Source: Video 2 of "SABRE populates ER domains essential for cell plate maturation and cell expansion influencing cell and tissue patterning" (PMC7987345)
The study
The authors used CRISPR-Cas9 to insert a stop cassette into the single moss SABRE gene, making a null mutant, and compared mutant and wild-type plants by live imaging. SABRE was first identified in seed plants; where and how it acts was unclear.

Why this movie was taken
It is part of the basic description of the mutant, following individual filaments over time. Protonemata are the juvenile moss tissue, branching filaments one cell wide; as background, they normally extend at the tip of the apical cell, which is also the cell that divides. Two panels, as labelled in the frames: wild type (left) and sabre null (right). Colour brightfield, with no fluorescent marker or dye. The methods describe brightfield time-lapse of plants in liquid medium in microfluidic devices under continuous light, with a 20x objective. One image every 10 min; the printed clock runs from 0 to 790 min. Scale bar 5 µm.

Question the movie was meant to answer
How do protonemal filaments with and without SABRE compare in their growth over time?

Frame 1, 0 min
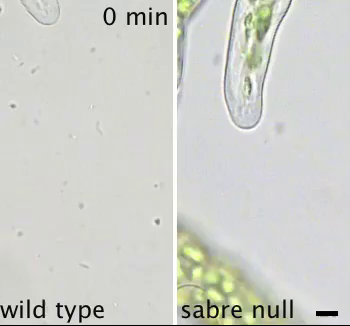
Each panel follows the apical cell of a moss protonema, the cell that both lengthens the filament and divides to add cells behind it. In tip-growing moss cells generally, turgor stretches the wall at the apical dome while actin and microtubules help focus secretion of new membrane and wall material there. Expansion is thus confined to the tip and the flanks stay tubular. Removing SABRE tests whether this extension, and the divisions that accompany it, can be sustained without the protein.

At the start, both apical cells look intact and polarized. The wild-type cell has only its rounded, pale apex in view, too little to judge its chloroplasts or identify it as chloronema or caulonema. The sabre null cell shows more of its length: a smooth dome filled with clear cytoplasm, and chloroplasts held further back, the foremost one slender and aligned with the growth axis. Losing SABRE has therefore not prevented this cell from building a tubular, polarized tip, although its flanks bend and widen slightly behind the apex. Chloroplast-packed tissue, probably from the same mutant plant, lies nearby.

The different starting positions reflect framing, not growth; one frame cannot reveal rate or whether either tip is currently extending.

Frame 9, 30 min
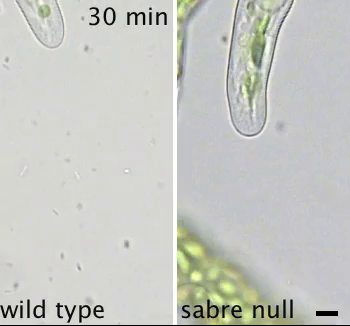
Both apical cells are elongating by tip growth, but the wild-type cell is about three times faster. Its dome advances about one scale-bar length (roughly 5 µm) in 30 min, while the sabre null tip gains about a third of that. Each advances in every 10-min step, so the mutant's deficit here is persistent slow extension rather than a stall. The surrounding mutant tissue stays in place, which argues against drift.

The null dome remains smooth and of similar width, so wall expansion still looks confined to the apex. Slower delivery of wall material, a stiffer wall or lower turgor could each explain the difference, and brightfield cannot separate them.

Cytoplasm moves forward in both cells. A round chloroplast follows the wild-type tip into view; mutant chloroplasts advance faster than their tip and bunch behind it, with a thin strand, probably cytoplasmic, reaching into the dome. A large rounded body also appears farther back in the mutant, possibly the nucleus or a vacuole. Neither cell shows a new cross wall.

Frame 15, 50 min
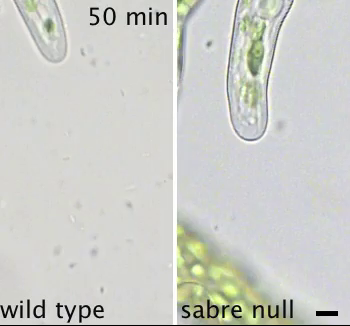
Both apical cells keep tip-growing, and the difference in rate persists. The wild-type dome advances about two-thirds of a scale-bar length in 20 min, while the sabre null tip gains roughly a third of that. Each still moves forward in both 10-min steps, with neither tip swelling or turning sharply, so the mutant remains able to polarize expansion but extends slowly.

The wild-type cell's leading chloroplast keeps a nearly constant distance from the apex as another follows into view, so its organelles travel with the growing tip. In the null cell, the large spindle-shaped chloroplast again advances somewhat faster than the tip, so slow extension does not reflect a general arrest of intracellular movement.

The mutant's subapical strand is gone by 40 min, and small refractile bodies, perhaps vacuoles, appear near the dome by 50 min. The strand was therefore transient, or moved out of focus, and the cytoplasm is still reorganizing. No new cross wall is visible in either cell.

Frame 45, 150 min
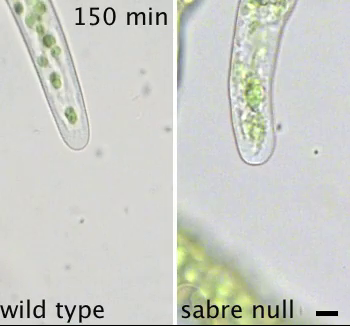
Both apical cells sustain polarized tip growth, and the wild type now outpaces the sabre null by about three and a half to one. Its dome advances about four scale-bar lengths in 100 min at a nearly constant rate, against just over one for the mutant. The mutant keeps inching forward throughout with its tubular width unchanged, so losing SABRE still limits how fast the apex expands, not where.

The wild-type cell now shows discrete, round to oval chloroplasts spaced along its axis, and the leader still holds its distance behind the apex. In the mutant, chloroplasts keep moving forward faster than the tip, crowding together and shrinking the clear apical zone. Forward transport therefore probably continues while the wall fails to keep pace, though cause and effect are unclear.

Fine strands, probably cytoplasmic, fan into the mutant dome from 60 to 130 min, then are no longer distinct; a focus shift contributes to this change. The strand noted earlier was thus recurrent. Neither cell shows a new cross wall.

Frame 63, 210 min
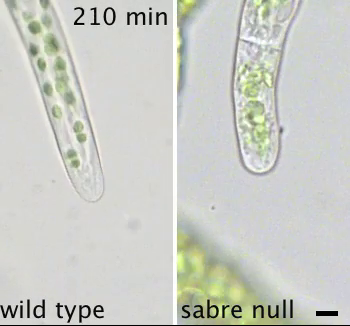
The sabre null apical cell has divided. A thin, nearly transverse cross wall first appears at 160 min, already spanning the filament, and persists. At 150 min this site lay in a chloroplast-poor zone, probably cleared by the spindle and then the phragmoplast, the microtubule array that builds the cell plate. The forward crowding of chloroplasts noted earlier may therefore partly reflect preparation for division. Losing SABRE has not prevented this wall from being placed and spanning the cell, though brightfield cannot show whether it is normal.

The mutant tip gains less than half a scale-bar length in 60 min, part of it a small shift of the whole cell, and nearly stalls from 180 to 200 min. The wild-type tip keeps its pace, advancing about two and a half lengths.

Wild-type chloroplasts are probably dividing: the leader goes from oval to two-lobed, and the next resolves into a pair. The leader now trails the apex slightly farther. No wild-type cross wall is in view, but its older segment lies outside the frame.

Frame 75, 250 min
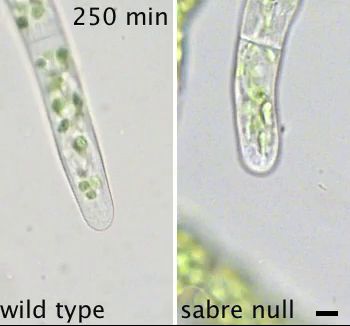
The wild-type apical cell is now completing its own division. Chloroplasts thin out in a band across the cell by 240 min, and at 250 min a thin, slightly oblique cross wall is visible there. Faint streaks flank it, possibly phragmoplast microtubules. The same order of clearing then wall in both genotypes supports reading the mutant's earlier clear zone as mitotic. The new wild-type apical cell is about nine scale-bar lengths long, versus about six in the sabre null, so faster extension yields a longer cell.

The wild-type tip keeps growing through division but slows step by step, advancing about one and a half lengths in 40 min; division may temporarily compete with tip growth for the cytoskeleton and secretion.

The sabre null tip is essentially stalled. Its cross wall stays put and looks sharper, perhaps from maturation or focus, while chloroplasts spread back to it. The cell interior is therefore still reorganizing although extension has not resumed.

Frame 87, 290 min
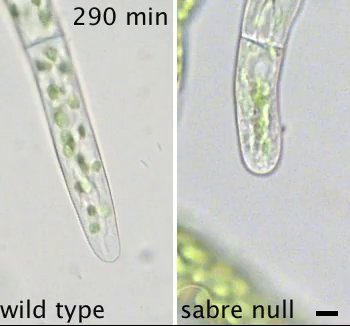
The wild-type apical cell finishes dividing and recovers its growth. Its cross wall goes from faint at 250 min to a distinct partition reaching both flanks by 290 min, consistent with the cell plate fusing with the side walls and gaining wall material. Chloroplasts spread back toward it as the cleared zone closes. The tip advances about one and a half scale-bar lengths, slowest between 260 and 270 min, then back to about its pre-division pace. That timing fits division temporarily competing with tip growth, although a few small steps cannot prove it. Fine strands, probably cytoplasmic, now reach into the slightly narrower dome.

The sabre null tip remains essentially stalled, more than two hours after its wall appeared, so its apical cell is still about six lengths long against more than ten in wild type. A pale round body below the mutant's cross wall becomes clearer, perhaps the daughter nucleus or a vacuole. Its chloroplasts regroup along the cell axis and granular cytoplasm fills the dome: the interior remains active without resumed extension.

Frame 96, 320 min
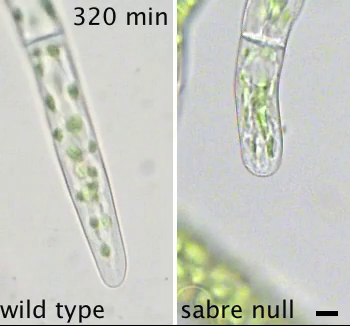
The wild-type apical cell has settled back into steady tip growth after division, whereas the sabre null cell still barely extends. The wild-type tip advances about 1.1 scale-bar lengths in 30 min, in similar steps and close to its pre-division pace. This supports the earlier slowdown being a temporary effect of division. The mutant gains about a tenth of a length, barely above frame-to-frame shifts, so its apical cell is now only about half as long as the wild type's.

The wild-type lead chloroplast keeps up with the apex and draws away from those behind it. Farther back, chloroplasts separate around a pale grey region, possibly the daughter nucleus or vacuole.

In the mutant, chloroplasts draw out along the axis with fine strands toward the dome, so cytoplasmic rearrangement continues without matching wall expansion. The pale body under its cross wall gives way to a broader clear area at the same level, which could be the daughter nucleus brought into a different focus, or a vacuole. The wall looks brighter and thicker by 320 min, from maturation or a focus change.

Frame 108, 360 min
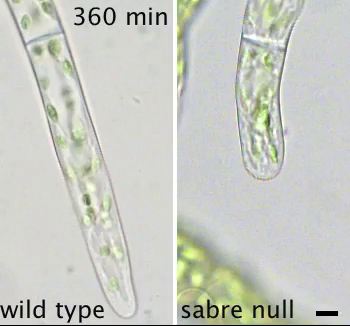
The wild-type apical cell keeps extending at its post-division rate while stretching its organelle array. Its tip gains about one and a half scale-bar lengths in 40 min, with no new cross wall. The leading chloroplasts travel almost as fast as the apex, whereas those beside the cross wall barely move, so the array lengthens with the cell. Active transport at the tip and vacuole growth behind could both contribute. A pale, rounded body becomes distinct near mid-cell from about 340 min, probably the nucleus, and fine strands, probably cytoplasmic, run lengthwise toward the dome.

The sabre null tip gains only about a tenth of a length once the shift of the whole cell is discounted, so its cell is now slightly under half the wild type's length. Its chloroplasts still rearrange, some reaching the cross wall as the clear area beneath it fills in. That wall looks no thicker now, so its apparent thickening at 320 min was probably a focus effect.

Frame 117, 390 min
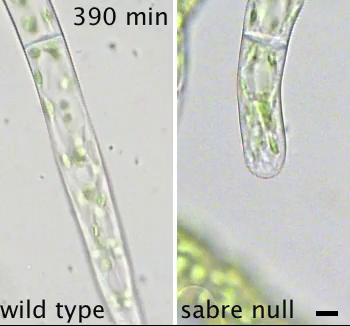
The wild-type apical cell grows out of view, while the sabre null cell makes no measurable extension. The wild-type dome passes the frame edge between 370 and 380 min. By 390 min almost the full filament width crosses that edge while the cross wall stays nearly fixed, so tip growth has continued, probably near its earlier pace, but its rate can no longer be read directly.

Behind the wild-type tip, some chloroplasts move forward and others pause, so they are not simply carried with the apex. Long clear spaces between them are probably vacuole divided by cytoplasmic strands.

The mutant's tip and cross wall shift back slightly together, leaving the cell's length unchanged. Its organelles still move: the chloroplasts nearest the dome retreat, enlarging the granular apical zone and reversing the earlier crowding, and a pale oval body, vacuole or nucleus, becomes distinct beneath the wall. Internal movement thus persists without wall expansion.

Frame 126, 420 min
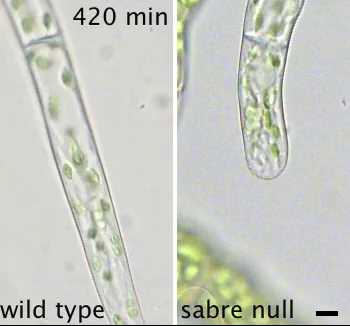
The wild-type apical cell is probably still extending out of view, judging from what its interior does. The pale rounded body taken as its nucleus moves about 0.8 of a scale-bar length toward the tip in 30 min, while the cross wall stays put. In moss apical cells generally, the nucleus follows the advancing tip, so this fits continued growth, though it gives no direct rate. A few large chloroplasts remain spaced out behind it, leaving a long, clear, probably vacuolated region. Farther forward, a side-by-side chloroplast pair near the flank hardly moves, so movement remains selective rather than bulk flow. The pair may be a recent division product.

The sabre null cell gains at most a tenth of a length, close to frame-to-frame shifts, and remains about six lengths long, with its dome smooth. Its chloroplasts regroup into a chain along the axis and the leading one edges forward, partly reversing the earlier retreat. Four hours after its cross wall appeared, this cell is still active inside but has not resumed appreciable wall expansion.

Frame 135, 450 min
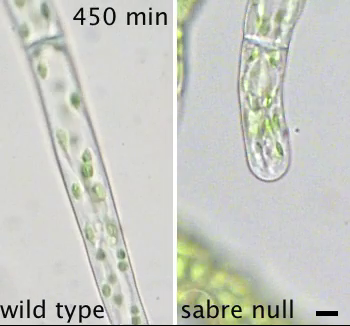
The wild-type apical cell is shifting most of its visible contents toward the unseen tip, consistent with continued tip growth. Its probable nucleus, now less sharply outlined, advances nearly one scale-bar length in 30 min past a fixed cross wall. The chloroplast pair that had hardly moved near the flank now gains about two-thirds of a length, so that was a pause. Other chloroplasts advance by different amounts, while the one nearest the wall lags. This uneven movement favours cytoskeletal transport over simple bulk flow. The long clear region behind fits vacuole expansion as the cytoplasm follows the apex.

The sabre null cell shows no convincing extension: its outline is unchanged until 440 min, and the tiny gain at 450 min coincides with a focus change. Its axial chloroplast chain loosens, and the leader stops advancing. A large oval clear body, edged by strands and more than half the cell's width, becomes distinct below the cross wall. It is probably the nucleus, because a pale body has stayed at about this level, one and a half to two lengths from the wall, since about 290 min, although a vacuole cannot be excluded. The nucleus would then be staying near the wall while the tip fails to advance.

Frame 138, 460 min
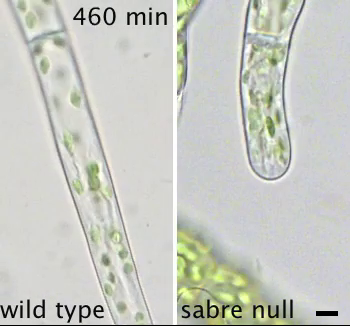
The wild-type apical cell is moving its organelles selectively rather than carrying its contents forward as one mass. Measured from the cross wall, a large two-lobed chloroplast near mid-cell advances about 0.8 of a scale-bar length in 10 min, passing a neighbour by the flank that hardly moves. The chloroplasts beside the wall also stay with it. This strengthens the case for transport along cytoskeletal tracks; the fine strands joining chloroplasts across the clear, probably vacuolar region may be the cytoplasm containing them. The tip remains out of view, so its growth rate cannot be read.

The sabre null apical cell still shows no extension: dome and cross wall shift back slightly together, leaving it about six lengths long. The tiny gain at 450 min was therefore probably not growth. A marked focus change makes its wall look broader, blurs the oval clear body taken as the nucleus and reveals lengthwise strands in the dome, so neither wall thickening nor movement of the nucleus can be inferred.

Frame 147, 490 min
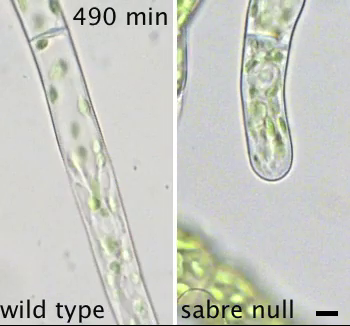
The sabre null apical cell still has no measurable extension, but its interior becomes easier to read. Its length stays near six scale bars, with the dome shape unchanged. From 470 min the clear area between the chloroplasts below the cross wall sharpens, and by 490 min it is a round body with a smaller round body inside, probably nucleus and nucleolus. This strengthens the reading of the oval clear body as the nucleus. It lies much nearer the wall than the dome, as might be expected if the tip has barely advanced since division, although the new outline partly reflects focus.

The wild-type cell keeps moving its contents toward the hidden tip. A pale oval body, probably its nucleus, reappears from 470 min and advances about 0.8 of a length in 20 min, with chloroplasts following behind. Fine strands converge on an elongated chloroplast there, consistent with cytoskeletal transport. Some chloroplasts near the wall now move forward, so their earlier stillness was only a pause.

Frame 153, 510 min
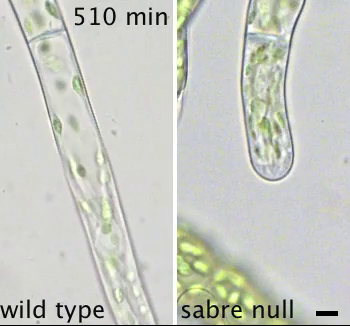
The wild-type apical cell is moving organelles in both directions. Its probable nucleus advances roughly half a scale-bar length toward the hidden tip in 20 min, and the elongated chloroplast behind it gains about one length. Meanwhile, a chloroplast at the flank nearer the cross wall retreats toward that wall by about one length, mostly in the first 10 min. Such opposed movement argues against bulk flow and further supports transport within cytoskeleton-guided strands. The nucleus's advance fits continued tip growth, though the rate remains unreadable.

The sabre null apical cell still shows no measurable extension, almost six hours after its cross wall appeared: wall and dome hold position. Its probable nucleus stays in place at 500 min, then becomes lost among lengthwise streaks by 510 min, perhaps only from refocusing. Chloroplasts rearrange behind a clear, finely textured dome, so the cell remains polarized and internally active. Neither cell shows a new cross wall.

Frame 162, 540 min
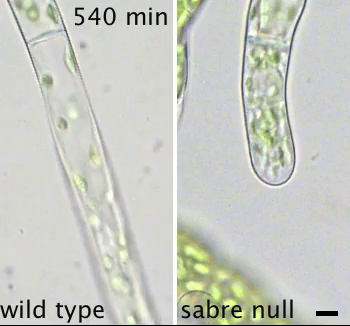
The sabre null apical cell is still scarcely extending. Its dome moves slightly forward, but the cross wall shifts the same way, leaving a net gain of at most about a tenth of a scale-bar length in 30 min, too little to call renewed growth. Its probable nucleus, a round clear body enclosing a smaller one, reappears by 540 min between the wall and the main chloroplast cluster. Its loss at 510 min was therefore probably a focus effect. Chloroplasts regroup on either side of it, and strands, probably cytoplasmic, again reach into the dome.

The wild-type cell keeps clearing its older end. Chloroplasts that had lagged near the fixed cross wall advance about one and a half lengths, leaving a longer clear region, probably vacuole. Yet an elongated chloroplast settles along the opposite flank near the wall by 530 min, so transport is still not uniform. This fits an apical cell extending beyond view, but the forward region is defocused, and its nucleus can no longer be tracked with confidence.

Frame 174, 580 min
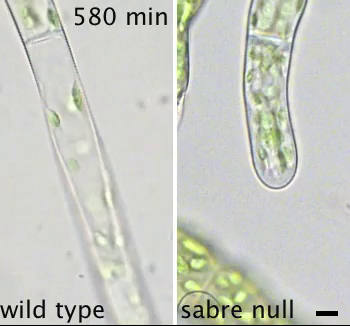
The wild-type apical cell is evacuating chloroplasts from its older end and may be preparing to divide again. The two rear flank chloroplasts make net advances of nearly two scale-bar lengths in 40 min while the cross wall stays almost fixed, leaving about two lengths beneath it clear as the large, probable vacuole fills that region. Movement is uneven: if I have followed the same chloroplast, the left-flank one retreats between 560 and 570 min, then moves forward again. Their spindle shapes against the flanks suggest confinement in thin cortical cytoplasm around the vacuole. Much farther forward, near the frame edge, a pale zone with few chloroplasts opens across the cell by 580 min. It resembles the band that cleared before this filament's last division, so it is probably mitotic, although that region is poorly focused and no wall can be seen there yet.

The sabre null apical cell may be extending again, very slowly: its dome creeps forward while the cross wall does not follow, a gain of roughly a fifth of a length, though refocusing makes the wall position less certain. Chloroplasts spread around its probable nucleus, which becomes hard to outline after 550 min. Its smooth dome remains polarized, with no new cross wall.

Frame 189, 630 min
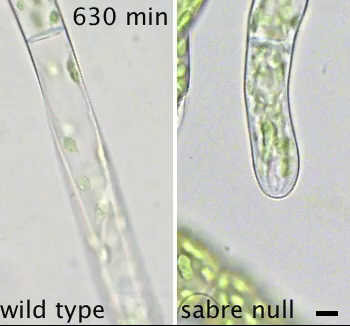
The wild-type apical cell has divided again. At 590 min fibrous material, probably phragmoplast and surrounding cytoplasm, borders the cleared zone near the frame edge; a thin, slightly oblique line crosses the filament there at 600 min and is a distinct wall at 610 min, before focus blurs it. It lies about twelve scale-bar lengths ahead of the previous wall and forms about 350 min after it. The visible part is therefore now a subapical cell, and the tip-growing cell is almost wholly out of view. A division so far along the filament fits continued tip growth, though its rate remains unreadable.

The sabre null apical cell has resumed very slow tip growth. Its dome advances in nearly every 10-min step while the cross wall follows only slightly, a net gain of about a third of a length in 50 min, so the long stall was not permanent. Expansion is still confined to a smooth, tubular apex. The probable nucleus reappears from 600 min about two lengths from the wall, with no clear advance.

In the wild type's rear region, the right-flank chloroplast retreats nearly two lengths toward the older wall by 620 min, while the left-flank one advances about two, then falls back about one. Opposed movement and reversals again favour cytoskeletal transport around a probable vacuole.

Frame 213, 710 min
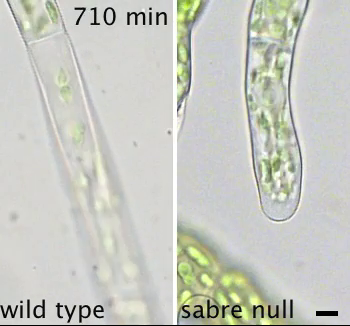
The sabre null apical cell has recovered tip growth to about its pre-division pace. Its dome gains about one scale-bar length in 80 min while the cross wall holds still, mostly after 650 min, yet this remains only about a third of the wild type's earlier rate. The long stall was therefore reversible, and slow expansion persists without SABRE. The new tip is slightly narrower, and by 710 min a smooth, organelle-poor cap lies ahead of the chloroplasts, as expected if secretion is again focused at the apex. The probable nucleus, with its smaller inner body, moves about half a length forward, as if following the tip.

The wild type's second wall persists as a blurred but stationary band near the frame edge, with chloroplasts gathered on its far side, so the cell in view is no longer the growing one. Its rear flank chloroplast leaves the flank and meets a second by 650 min; they then stay together, so this pair reflects movement rather than division. The sparse chloroplasts and wide clear spaces suggest a large vacuole. In caulonemata, large vacuoles likewise occupy subapical cells [PMC3476433], though this filament's type is not established.

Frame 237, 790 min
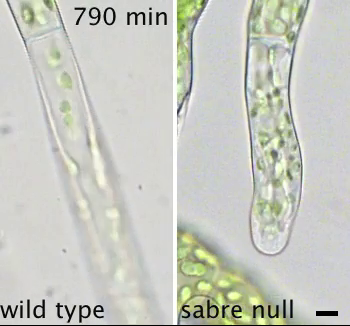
The sabre null apical cell accelerates but also steers off its old axis. Its dome gains about one and a half scale-bar lengths in 80 min while its cross wall holds still, mostly after 730 min. It now extends faster than before division, at roughly half the wild type's earlier rate. By 750 min the dome bulges to one side, and the narrower new segment curves that way, so the site of expansion has shifted. Reoriented cytoskeleton or uneven wall yielding could cause this; such bends may explain the older wavy flanks. The probable nucleus moves forward about one length, while clear spaces crossed by strands, probably vacuole, open beneath the wall: the cell is again redistributing its contents behind a growing tip. It has not visibly divided again, more than ten hours after its wall appeared, whereas the wild type's two walls formed about six hours apart.

In the wild type's subapical cell, chloroplasts move back toward the older cross wall and line up in the clear rear region. The newer wall at its far end stays in place, though out of focus, so this redistribution now takes place in a cell that no longer carries the tip.

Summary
Moss filaments lengthen by wall expansion confined to the dome of the apical cell, which also divides to add cells behind it. The wild-type apical cell advanced about ten scale-bar lengths in 250 min. It slowed as a cross wall formed (visible from 250 min), regained its pace after 270 min and left view by 380 min. It divided again near the frame edge: a clear zone by 580 min, then a second wall at 600 to 610 min, about twelve lengths ahead of the first. The cell left in view was then subapical, largely vacuolated as far as brightfield can tell, with chloroplasts moving both ways along it.

The sabre null cell also kept a polarized tube, but before division it grew at about a third of the wild-type rate. Its cross wall appeared at 160 min, already spanning the cell. Extension then nearly stopped, although organelles kept rearranging around a probable nucleus that stayed near the wall. Comparing the 250 and 510 min frames, the cell lengthened by only about half a length, a creep too slow to resolve in single intervals. Growth became clear after about 580 min, accelerated after 730 min and veered off axis, leaving the cell about ten lengths long at 790 min.

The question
The filament without SABRE grows more slowly and less steadily, but still by polarized tip growth, and it can divide. It gained about six lengths in 790 min, whereas the wild type gained ten by 250 min (compare 0 and 250 min). It nearly stalled (250 to 510 min) and recovered to about half the wild-type rate, with a bent tip (790 min). It formed one wall in view; the wild type formed two, about 350 min apart.

The movie answers partly: the rate difference is clear for these two cells, but there is one filament per genotype, cell identity is unmatched and the wild-type tip is out of view after 380 min. It does not show the mechanism.

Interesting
1. *Long stall after division in the mutant.* The wild type slowed only briefly, so SABRE may help a cell restart tip secretion after building a wall. The stall is clear, but its length may not be typical: two null cells in the same study's nuclear-movement movie (Video 11) also slowed around division, yet sped up again within about an hour or so. Test: follow many divisions with markers for microtubules, actin and the cell plate, and see whether stalls track division and are rescued by restoring SABRE.

2. *Off-axis regrowth through a narrower tip.* The expansion site may wander without SABRE, or the wall may yield unevenly. A narrowed new tip also follows division in the null cells of Video 11, so the narrowing probably recurs; the bend is clear here but its cause is a guess, and the nearby tissue or the device could contribute. Test: image apical actin and microtubules with a wall stain during recovery, in isolated filaments.

3. *Opposed chloroplast movement and reversals in the wild type.* These suggest transport on cytoskeletal tracks around a vacuole. I am fairly confident they are not bulk flow: other work reports no cytoplasmic streaming in this moss, and slow organelle movement with low persistence in its caulonemata [PMC3476433]. Test: track chloroplasts with a vacuolar membrane marker while depolymerizing actin or microtubules separately.

